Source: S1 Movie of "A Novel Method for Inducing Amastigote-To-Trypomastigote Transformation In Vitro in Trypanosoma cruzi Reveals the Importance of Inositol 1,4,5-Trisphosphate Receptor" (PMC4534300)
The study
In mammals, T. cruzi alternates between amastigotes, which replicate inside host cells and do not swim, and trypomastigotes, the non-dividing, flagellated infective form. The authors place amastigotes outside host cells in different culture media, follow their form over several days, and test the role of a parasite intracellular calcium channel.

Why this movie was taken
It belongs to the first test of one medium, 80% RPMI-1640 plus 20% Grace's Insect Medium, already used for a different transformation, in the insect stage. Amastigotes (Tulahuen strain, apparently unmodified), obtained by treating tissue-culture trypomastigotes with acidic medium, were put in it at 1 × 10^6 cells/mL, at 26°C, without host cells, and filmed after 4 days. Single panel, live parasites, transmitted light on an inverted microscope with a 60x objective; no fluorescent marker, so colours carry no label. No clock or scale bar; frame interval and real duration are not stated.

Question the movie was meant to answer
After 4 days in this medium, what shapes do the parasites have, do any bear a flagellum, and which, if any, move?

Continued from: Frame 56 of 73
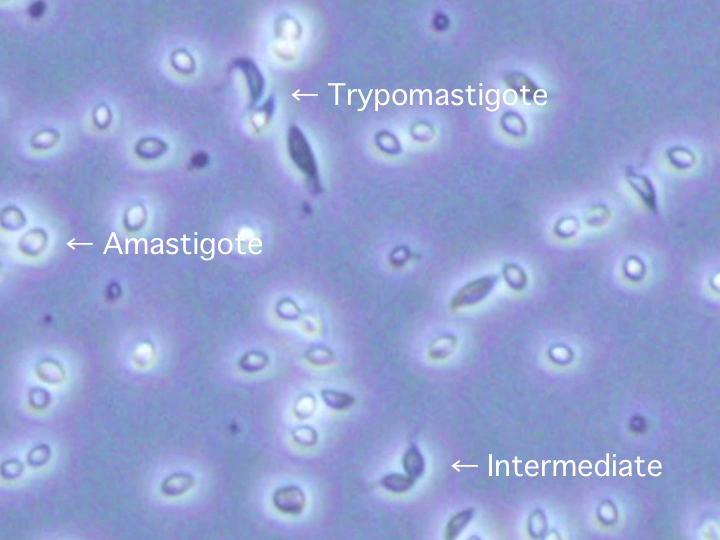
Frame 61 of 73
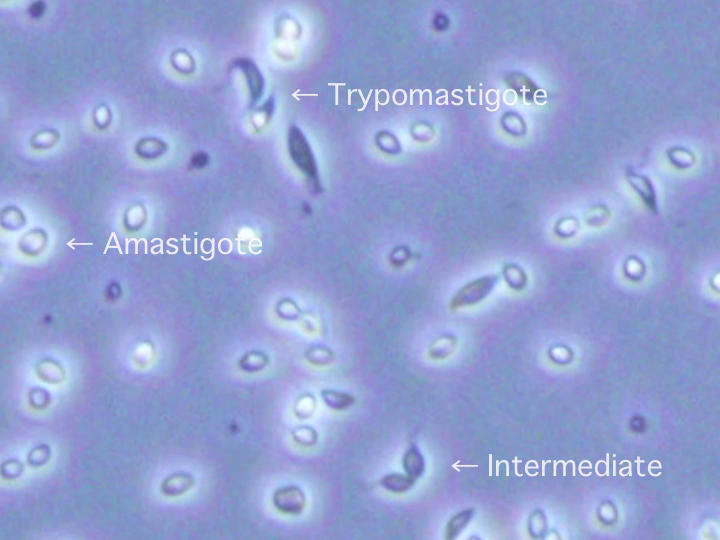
No parasite changes form or position over this interval. The labelled trypomastigote stays gently curved, the crescent stays folded and even the amastigotes that shift whenever the image changes hold still, so this is again most simply a repeated image and cannot tell us whether beating paused. Only the authors' labels begin to fade.

The held view does show one amastigote-like cell, above and left of the labelled intermediates, drawn out to a narrow point against a smaller bright partner. Amastigotes are known to replicate by binary fission, and trypanosomes stay joined by a thin bridge late in cytokinesis (shown in T. brucei, PMC4159584), so this could be a pair finishing division. If so, some round cells would still be cycling rather than remodelling, which would help explain the mixed population. A round cell beginning to taper at one pole while touching a neighbour could look the same, and without visible separation the two cannot be told apart.

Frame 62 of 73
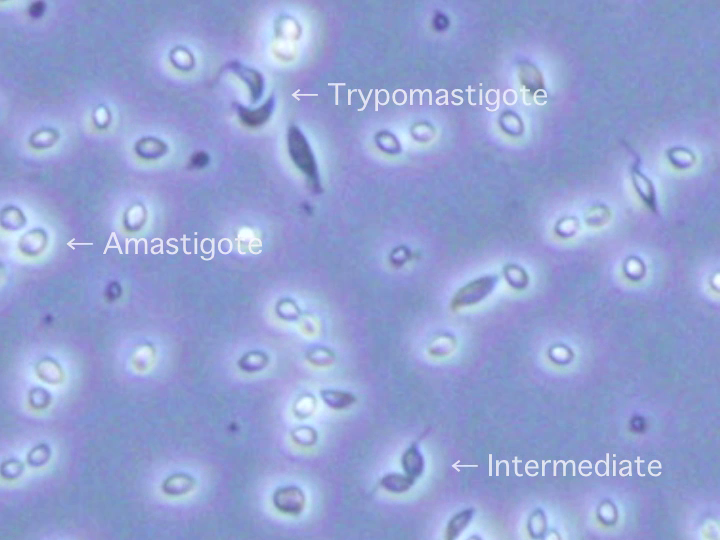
The flagella of the slender parasites are bending again, and the fullest waveform so far is near the round pair. That parasite's flagellum, thrown to the far side a moment ago, now reaches well forward with opposite bends along it, while the pointed rear stays in place. Dyneins active on opposite sides of the axoneme would produce this, and the fixed rear again favours attachment. The labelled trypomastigote arches more and its flagellum sweeps away from the body. The crescent reopens into a wholly dark cup, its bright end lost as before.

The intermediates now show both threads at once and clearly: the upper cell's has gone from upright to long and slanted, the lower cell's hangs steeply down, and neither body moves. Their flagella are therefore probably working before the body has fully lengthened.

The leaf-shaped parasite turns more upright in the same sense as before, still without bending. A brightly shining amastigote below the amastigote label dims to an oval outline with a dark patch as it rolls or settles, so brightness here depends on tilt and height as well as thickness. The large spindle holds still, and the possible dividing pair has not separated.

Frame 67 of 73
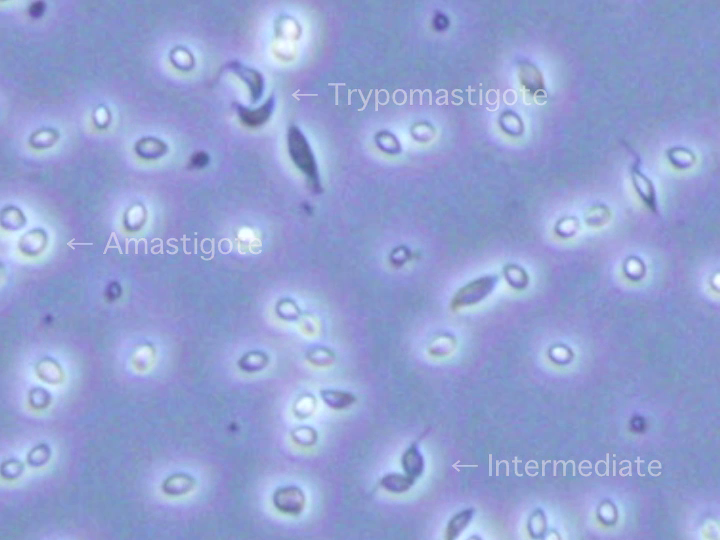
No parasite changes form or position over this interval. The slender parasite near the round pair keeps its doubly bent flagellum and even the amastigotes that shift whenever the image changes hold still, so this is again most simply a repeated image with no information about beating. Only the authors' labels fade.

The held view bears on why the large spindle has not bent. Its body is broader than those of the flexing trypomastigotes and narrows at its lower end into a short, dark extension, which may be its posterior tip or a flagellum just emerging. If it is a flagellum, little of it is free, and a thick body with its microtubule corset would resist bending more than a slender one. Elongation would then have come before effective motility in this cell, the reverse of the order suggested for the intermediates. A dead or fully stuck parasite would look equally rigid, so this remains a guess.

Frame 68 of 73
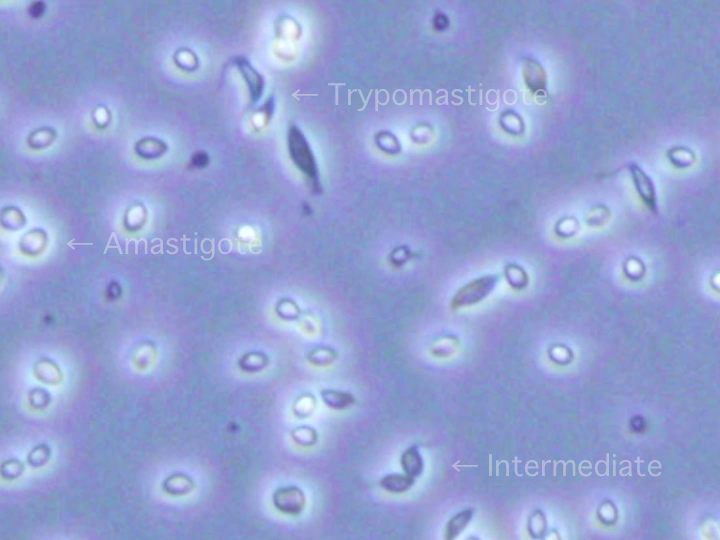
The intermediates add to the evidence that a flagellum works before the body has lengthened. The thread on the upper cell, long and slanted a moment ago, is now bent sideways near its base, and the lower cell's thread lifts from hanging steeply to lying outward, while both plump bodies stay put. Passive swaying would mostly pivot a stiff thread, so repeated changes of angle and curvature in two threads favour dynein-driven beating.

Near the round pair, the slender parasite's flagellum, extended forward before, is folded sharply to one side while its body and pointed rear hold still. The curvature again sits mostly in the free part, as expected if the microtubule corset stiffens the rest. The labelled trypomastigote straightens its body, and its flagellum hangs down from the front. The crescent folds steeply with one bright end, as before.

The leaf-shaped parasite turns slightly more upright. Amastigotes on opposite sides of their neighbours shift in opposite directions without reshaping, and the large spindle remains rigid.

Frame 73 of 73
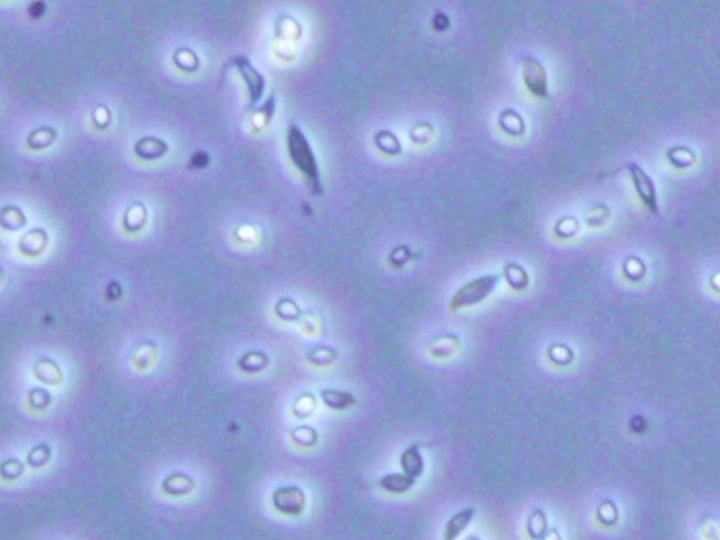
No parasite changes form or position over this interval, and even the amastigotes that shift whenever the image changes hold still, so this is again most simply a repeated image that says nothing about whether beating paused. Only the authors' labels disappear.

Their loss uncovers the whole of the leaf-shaped parasite partly hidden by the trypomastigote label. It is broader than the flexing trypomastigotes, pointed at its lower end and without a clearly resolved flagellum. Similar leaf-shaped forms lie between amastigotes and trypomastigotes in host cells (PMC11510640), so it is probably another partly remodelled cell. It has turned steadily without bending, which is weak evidence for active motility.

After four days, then, most cells remain round and at most jostle or turn, a few slender, flagellated ones bend vigorously in place, and the two plump intermediates swing their flagella over still bodies. Intermediate shapes suit asynchronous remodelling driven by medium and temperature, without host cells. The movie never follows one cell through that change, however, so trypomastigotes that escaped acid conversion are not excluded, and no cell is seen swimming freely.

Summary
*Trypanosoma cruzi* changes stage by remodelling its flagellum and the microtubule corset that sets body shape. After four days without host cells, the population is mixed in frame 1: mostly round, bright-centred amastigotes, some dark, plump, leaf- or spindle-shaped cells, and a few slender trypomastigotes.

The slender cells bend most. They take new postures at each image change (frames 2, 14, then every six frames to 68) and return to earlier ones, consistent with dynein bending an elastic body through an attached flagellum. The labelled trypomastigote carries two opposite bends in frame 38, and the slender parasite near the round pair in frames 20, 50 and 62; the latter bends about a fixed rear. None travels.

Both labelled intermediates swing their threads while their bodies stay still, from the first image change (2) and most clearly at 14–26 and 50–68. Some amastigotes shift, turn or roll without bending while others do not move, and the large spindle stays rigid. No cell changes stage on screen. The file holds only twelve different images and no clock, so beat frequency and wave direction are hidden.

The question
The movie answers partly. Shapes are clear in frame 1: round to oval amastigotes predominate, with plump intermediates, broad spindles or leaf shapes, and slender curved trypomastigotes. Flagella are clear on the labelled trypomastigote (frames 26, 38 and 43) and the slender parasite near the round pair (26, 62 and 73), and probable on both intermediates (1, 26, 62). The two slender cells and the crescent move actively, by flexing in place (2, 20, 38, 50, 62). The intermediates probably beat their flagella without moving their bodies. Amastigotes only jostle or turn; their short flagella, known to beat in other work (PMC10128032), are not resolved here.

Free swimming is not seen. Stage identity rests on the authors' labels because kinetoplasts are unresolved, and the slender cells' origin from amastigotes is inferred.

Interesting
1. The slender parasite near the round pair keeps its pointed rear in place while its front bends (1–73). It may be attached there, which would explain beating without travel. Confidence is moderate, since a beat could mainly move the front. High-speed filming on non-adhesive glass, with gentle flow, would test this.

2. Both intermediates' threads change angle and curvature (2, 14–26, 50–68) while their bodies stay plump, whereas the large spindle is long but rigid. Flagellum and body growth may be separable, with more than one route through remodelling. Confidence is moderate that the threads beat, low for separate routes: the spindle may be dead, and the pair may be late in division or trypomastigotes still rounding up. Following single cells for days with flagellar, kinetoplast and viability markers would test this.

3. The spindle touching an oval cell near the field centre stays put while its partner tips back and forth. The line joining them thins in frame 14, thickens again by 44 and thins once more from 50. Such a reversible gap favours chance contact over division, with moderate confidence, because a flexible bridge could also go in and out of focus. Time-lapse with DNA and membrane dyes would show whether a bridge or sister nuclei exist.

